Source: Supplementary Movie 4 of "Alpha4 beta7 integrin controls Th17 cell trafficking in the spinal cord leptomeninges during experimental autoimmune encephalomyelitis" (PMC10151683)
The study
The authors ask which integrins Th1 and Th17 cells use to adhere in spinal cord leptomeningeal vessels and to move in the subarachnoid space (SAS) of mice with experimental autoimmune encephalomyelitis (EAE), a multiple sclerosis model.

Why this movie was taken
It tests α4β7 integrin in Th17 cells that have already left the vessels. MOG35-55-specific Th17 cells, made in vitro from 2D2 TCR transgenic mice and labelled with CMAC (blue), were injected intravenously into MOG-immunised C57BL/6 mice at disease onset. The dorsal spinal SAS was imaged by two-photon microscopy 48 h later, at disease peak. Green: vessels, filled with 70 kDa FITC-dextran. Left ("Th17 CTRL"): before antibody. Right: after 30 min of blocking anti-α4β7 antibody applied to the exposed cord. Coloured lines are cell tracks; the bar gives speed, 0 to 0.2 (µm/s per the caption). Stacks 70 µm deep (2.5 µm steps), every 35-40 s; no clock, total duration not stated. Scale bars 50 µm.

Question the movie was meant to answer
How do Th17 cells move in the spinal SAS before and after the antibody, and does their movement differ?

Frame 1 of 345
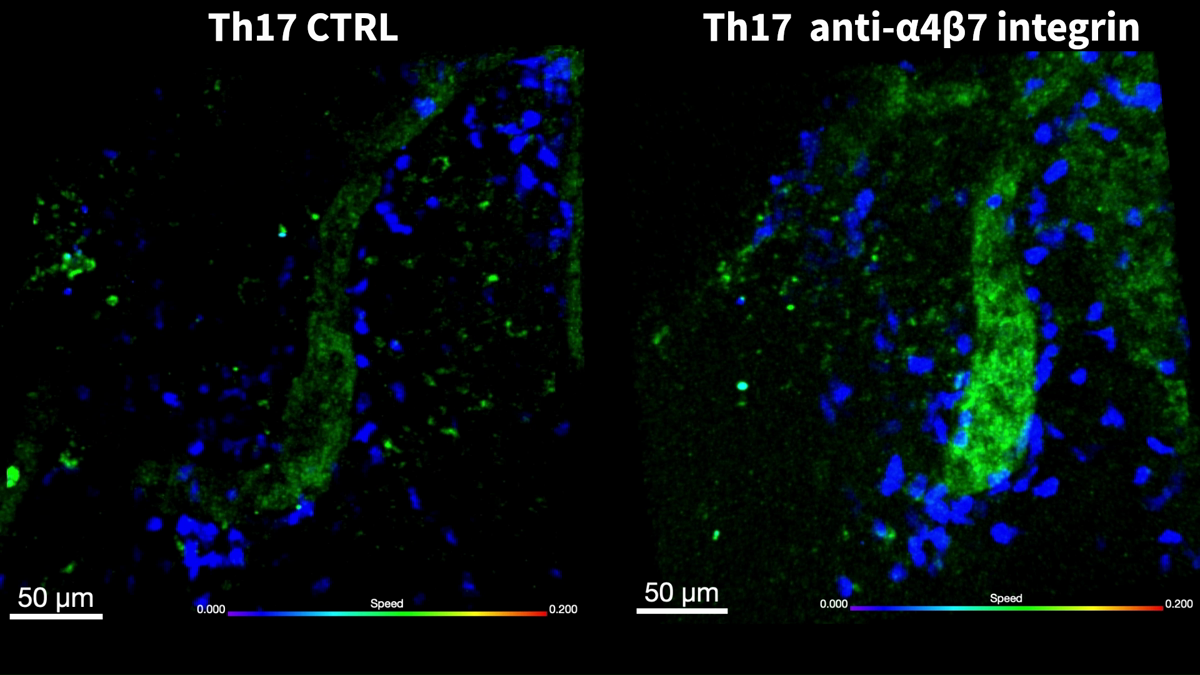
MOG-specific Th17 cells are in the spinal leptomeninges at EAE peak, two days after transfer. To get here they had to arrest in meningeal vessels and cross the endothelium into the subarachnoid space, a CSF-filled compartment strung with collagen and populated by fibroblasts and macrophages. In EAE generally, T cells crawl there in an amoeboid way and pause on phagocytes that present myelin antigen, which reactivates them. The experiment asks whether that crawling needs α4β7, which can bind VCAM-1, fibronectin and MAdCAM-1; α4β1 or LFA-1 could compensate, or the cells could move with little adhesion.

In both conditions most CMAC-labelled cells already lie outside the dextran-filled lumen, lined along the vessel's outer wall, clustered around its lower bend or scattered through the tissue. The few overlapping the lumen may lie above or below it, since the stack is projected. Before antibody, bright extravascular dextran specks are probably leaked tracer taken up by phagocytes. After antibody, several cells are elongated or angular, as expected of polarised, crawling T cells, so blockade has neither cleared them from the perivascular space nor made them all round. No tracks are drawn yet, so motility in either condition is still unknown.

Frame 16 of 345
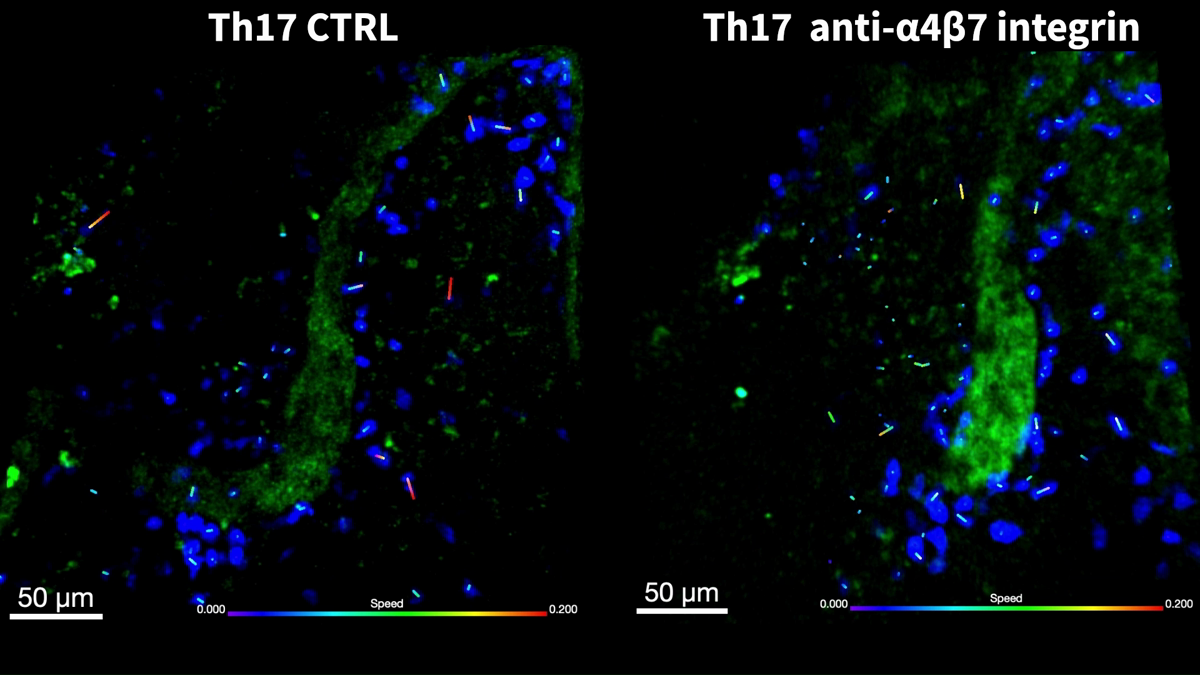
Th17 cells have begun to move in both conditions, and the first tracks, each covering a single interval between stacks (35-40 s), already show a mixed population. Before antibody, the few steps near the top of the speed scale (about 0.2 µm/s, or 12 µm/min) mostly belong to isolated cells out in the subarachnoid tissue. Cells lining the vessel and packed in clusters mostly make short, slow steps, probably held by perivascular matrix, phagocyte contacts or crowding.

After α4β7 blockade, cells still crawl. Some beyond the vessel have elongated along their short tracks, as polarised amoeboid cells would, but most steps are slow and many wall-associated cells barely move. Fewer steps reach top speed, a hint of slowing that is too early to trust. Several treated cells beside the vessel also faded as the dextran signal dropped, so a focal shift could be distorting tracks there.

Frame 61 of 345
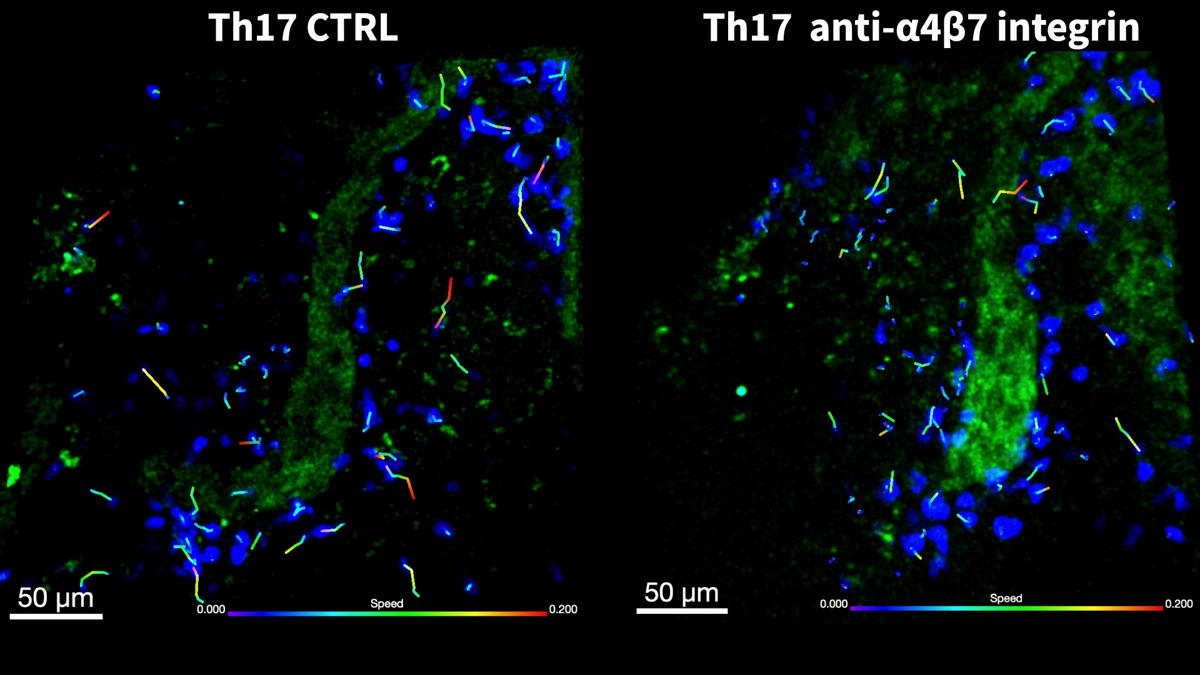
Th17 cells in both conditions now crawl in a stop-and-go way, with tracks that lengthen, bend and change speed from step to step. Before antibody, a cell in the open tissue beside the vessel made a near-top-speed step, slowed, then sped up again, covering roughly 25-30 µm in all. Another ran about 20 µm out of the tissue to the edge of the lower cluster, so cells are joining the cluster while its members shuffle slowly. Slowing and turning probably reflect collagen obstacles or brief contacts with phagocytes, which are unlabelled here.

After α4β7 blockade, one cell to the side of the vessel crawls about 20 µm in a nearly straight run, and another near the upper vessel takes a top-speed step. Some cells can therefore still move fast, probably through other integrins or low-adhesion crawling. Many wall-lining cells stay put and fast steps remain fewer, though many short tracks sit on small, dim spots that may be deep cells or debris, which could exaggerate the slowing.

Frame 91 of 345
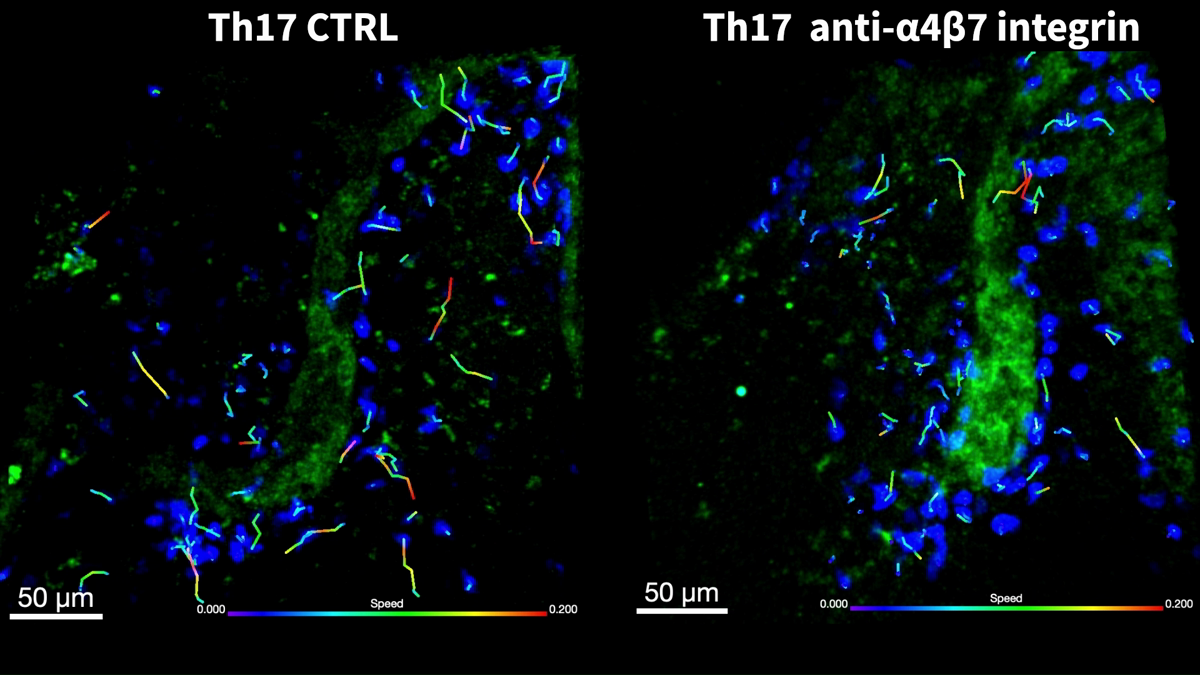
Th17 cells keep crawling in both conditions, but some now differ in how much ground they gain. Before antibody, several cells add displacement: one in the open tissue extends its run, another beside the vessel curves onward, and one in the upper cluster turns sharply into a near-top-speed step. A cell that began on the vessel's wall has moved inward and now lies over the vessel's outline, but the projection cannot tell crawling over the wall from re-entry.

After α4β7 blockade, fast steps still occur, including a new one in the tissue away from the vessel, so the motor machinery works. Yet near the upper vessel tracks double back, one at high speed, and a cell beside the vessel reverses within a few micrometres. The earlier straight runner has almost stalled, and most wall-lining cells hold position. Losing α4β7 grip may shorten productive runs, though phagocyte contacts could produce the same turning, and linking errors between crowded neighbours could fake the fast reversal.

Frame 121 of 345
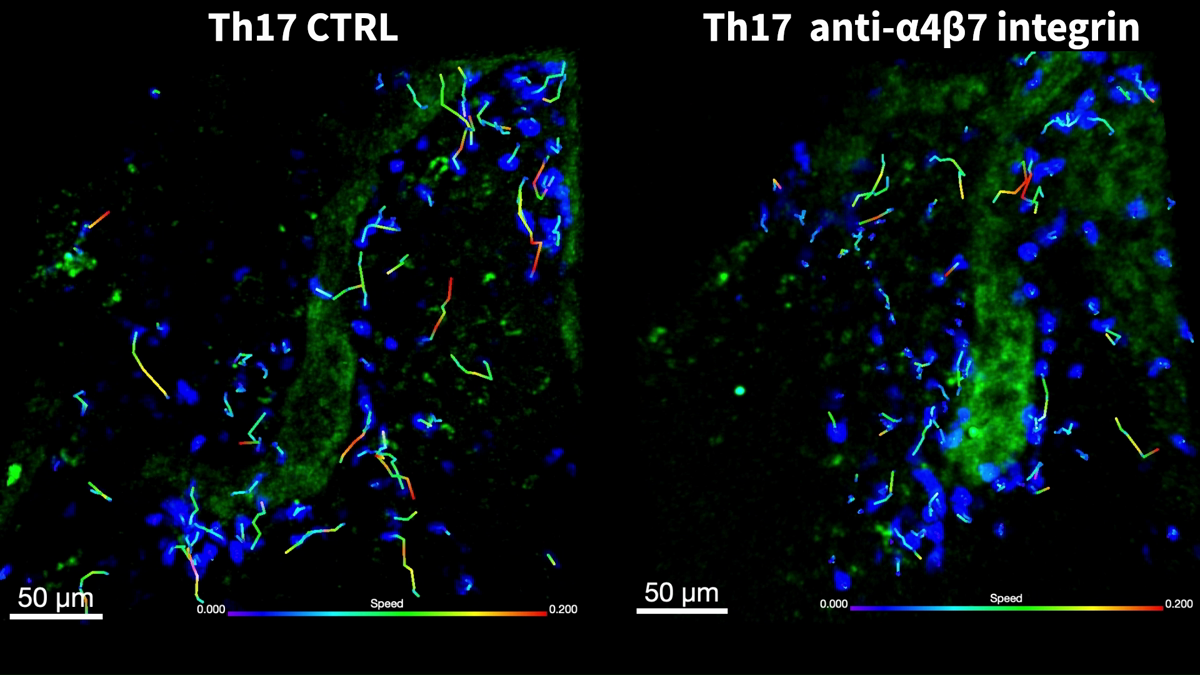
Th17 cells in both conditions keep alternating between pauses and runs, and some now crawl along the vessel's outer side. Before antibody, a cell near the lower bend has lengthened its path along the wall to about 20 µm, so the vessel's surface seems able to act as a track, perhaps through VCAM-1 or fibronectin, as well as a place to stop. Another cell leaves the upper cluster at near-top speed, slows where it meets a ring of dextran-rich vesicles and edges around it. The ring is probably a phagocyte full of leaked tracer, so this may be a brief antigen check, though depth is unresolved.

After α4β7 blockade, one cell likewise covers roughly 20 µm beside the wall at moderate speed, so following this surface does not strictly require α4β7; α4β1 or LFA-1 could support it. The straight runner I called nearly stalled appears to have turned and sped up, suggesting a pause, although no clear cell sits at its tip. Another fast step joins two neighbouring cells and could be a linking error. Most wall-lining cells still barely move.

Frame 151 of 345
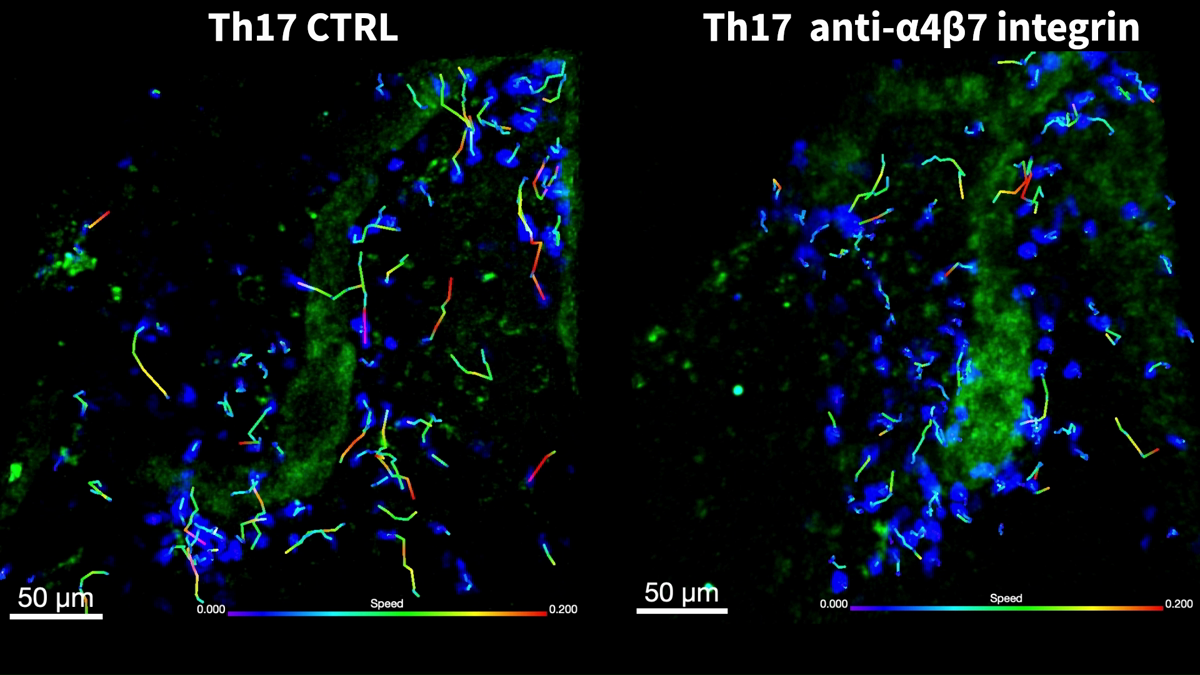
Th17 cells before antibody now make several productive runs, while α4β7-blocked cells mostly add slow, short steps. The cell I left over the vessel's outline has emerged on its far side, some 35 µm along its path. This favours crawling over or under the vessel's outer surface, since a cell that had re-entered would probably be swept along by blood. Another untreated cell, alone in the lower tissue, starts slowly and then covers about 20 µm with a near-top-speed step, and one at the edge of the upper cluster lengthens its fast run. A very fast step along the wall ends where a cell already sat, so it may be a linking error.

After blockade, one cell moves slowly toward the upper vessel and the wall-following cell turns back into its neighbours, while most wall-lining cells hold position. Weaker traction without α4β7 would fit, although dextran fading and cells brightening elsewhere suggest a depth shift that could affect tracking.

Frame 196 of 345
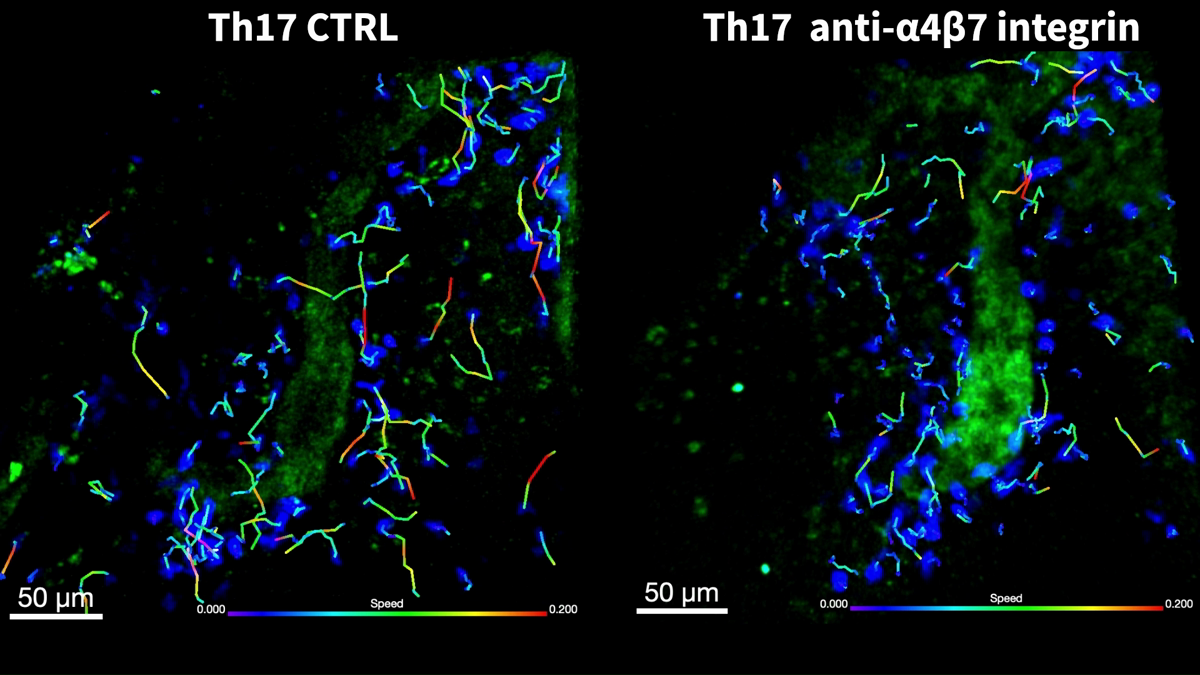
Untreated Th17 cells keep gaining ground by repeatedly turning and restarting, while most α4β7-blocked cells creep or hold position. Before antibody, the cell that crossed the vessel's outline advances about 10 µm further into the tissue beyond, which strengthens the case that it crawled over or under the wall. In the open tissue, one cell that had already turned back now makes a fairly fast run of some 20 µm, and another lengthens its path by about 10 µm. Near the dextran-rich ring, a second cell has left the upper cluster and joined the first, and both move slowly there, as cells sampling a phagocyte might. The cell whose fast wall step I doubted adds only a few slow micrometres.

After blockade, cells below the vessel extend slow, bent paths, and most along its sides barely shift. Blockade is not uniform, though: near the upper vessel one path lengthens considerably at moderate speed, a near-top-speed step appears in the adjacent cluster, and a slow crawler has reached the vessel and begun to overlap its edge. Other integrins or low-adhesion crawling probably support these exceptions. The earlier straight runner adds nothing and has no clear cell at its tip, so its line may be a finished track rather than a pause.

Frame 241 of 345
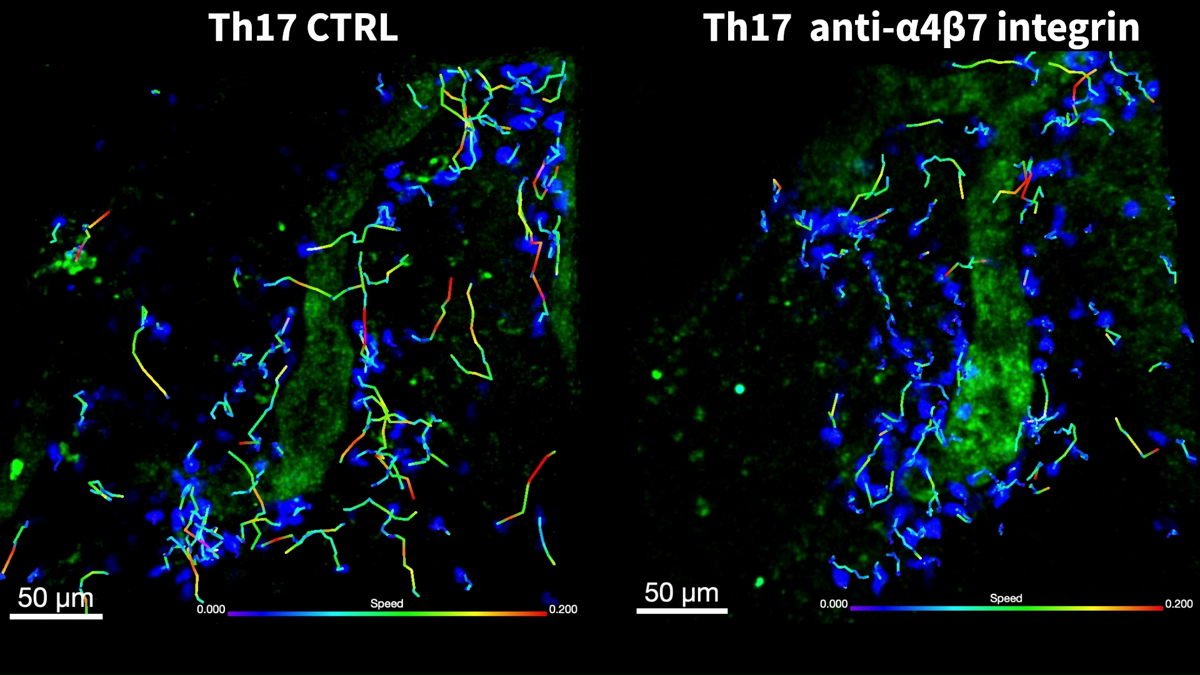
Untreated Th17 cells still use both the vessel surface and the open tissue as routes, while most α4β7-blocked cells stay local. Before antibody, a cell adds about 15 µm along the vessel's outer wall, bringing its slow-to-moderate path to a little over 40 µm, the longest wall-following path so far; its latest step is its fastest. A second cell advances across the vessel's outline, probably over or under it. In the open tissue, one cell's path lengthens and another turns and slows after its fast run. Beside the dextran-rich specks a labelled cell moves slowly away, while a near-top-speed step drawn into them has no cell at its tip and may be a linking error.

After blockade, the row of cells along one vessel wall holds its position almost unchanged. Exceptions persist: two paths near the upper vessel lengthen at moderate-to-high speed, and the cell at the vessel's edge starts a fast step over the vessel, with a faint labelled body just ahead of the track. α4β7 loss therefore seems to make sustained runs rarer without disabling the crawling machinery. Dextran and overlapping cells change together at the lower vessel, so a depth shift may still affect tracking there.

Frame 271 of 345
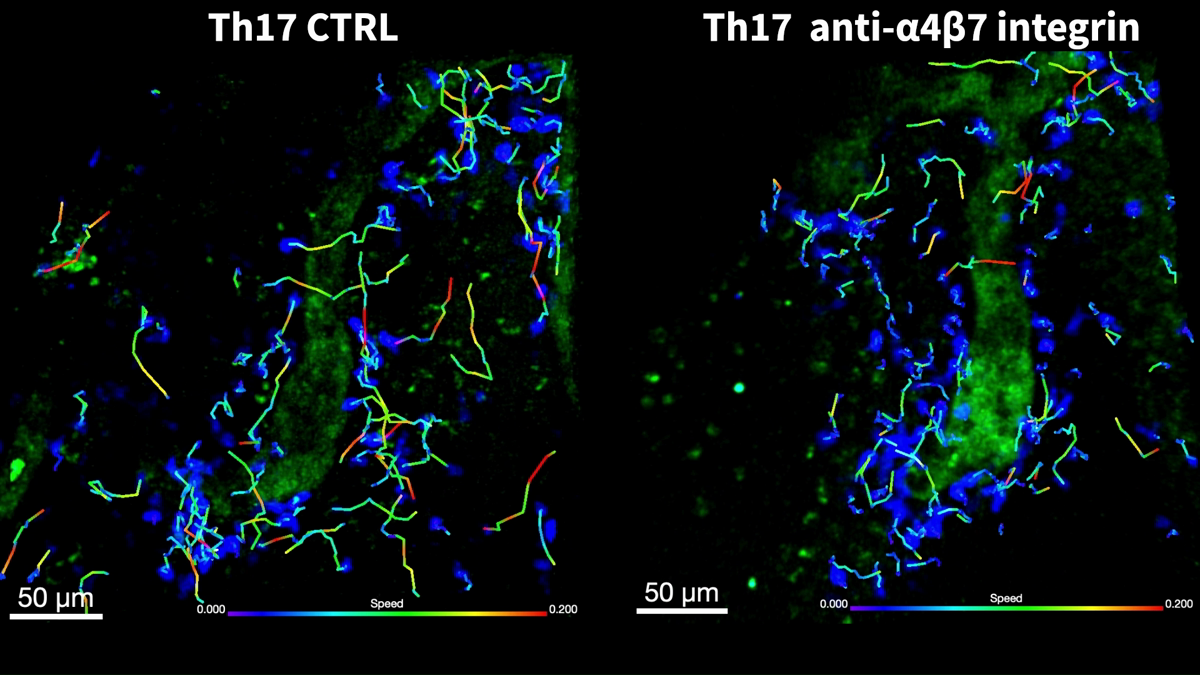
Untreated Th17 cells keep exploring in short bouts, while most α4β7-blocked cells still hold their places along the wall, though one blocked cell appears to have crossed the whole vessel outline. Before antibody, the second cell crossing the outline has emerged about 10 µm further on, again fitting a route over or under the wall. In the open tissue, a cell that had run fast turns, slows, then starts another near-top-speed step. By the dextran specks, one dim cell makes a fast run away from them, and a jump past them ends on a dim spot that was already there, so nothing here shows attraction.

After blockade, the crossing cell gains about 15 µm in one interval, beyond the top of the speed scale, and sits at the opposite wall among its neighbours. Its faint body was visible partway over the vessel one interval earlier, so the crossing is probably real and α4β7 dispensable for it, although the jump is long enough that a linking error remains possible. Lower on that wall, two cells elongate and leave their clump. The clustered cells below the vessel brighten together, which is more likely a depth shift than migration.

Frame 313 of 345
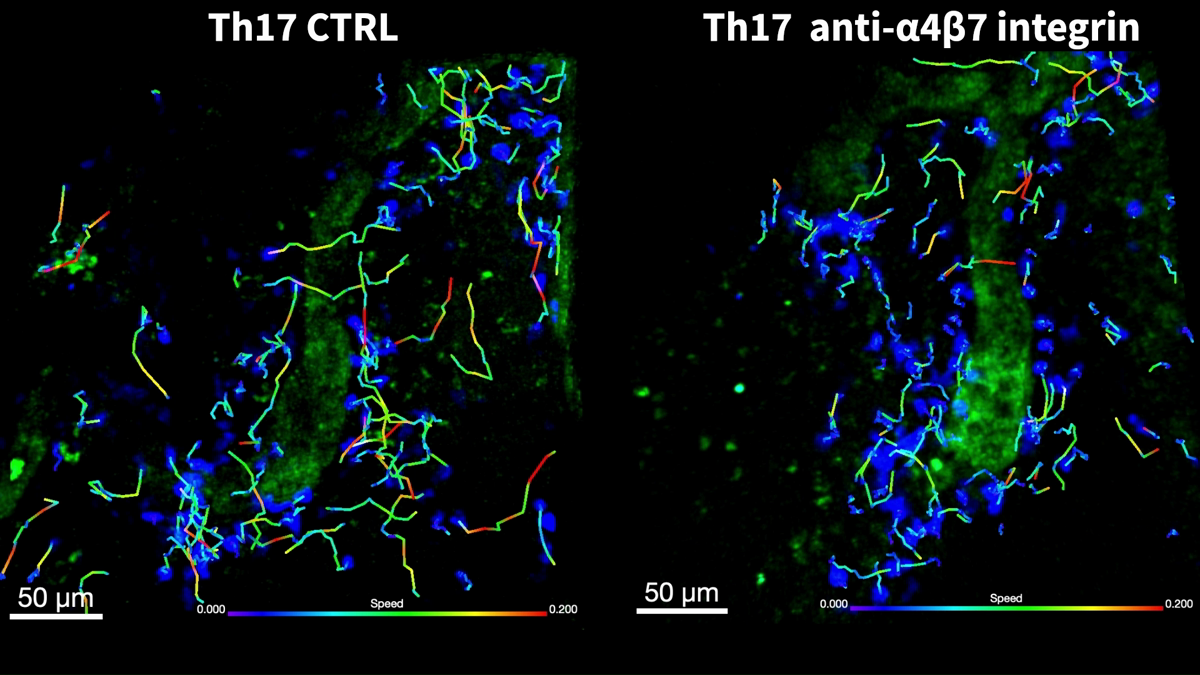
Untreated Th17 cells still turn pauses into displacement, while most α4β7-blocked cells make only small local moves. Before antibody, a cell already beyond the vessel's outline advances about 10 µm further into the tissue, a cell on the wall adds a stretch of similar length, and a cell in the lower open tissue gains about another 15 µm, partly at near-top speed, before slowing beside a stationary neighbour. Both routes therefore remain usable.

After blockade, the rows along the upper vessel sides stay nearly fixed, and the cell that seemed to cross the vessel has gone little further. Two cells that had left the clump at the lower wall climb roughly another 10 µm each beside the vessel at moderate speed, so blocked cells can still detach and make directed runs. One elongated cell in the nearby tissue has become compact and begun a fast step. Weaker traction without α4β7 is a likely explanation for the general slowness, but retention by phagocytes or matrix would look similar.

A second labelled cell now overlaps the lower lumen while dextran features there also change; this is probably wall crawling or a depth shift, and does not demonstrate re-entry.

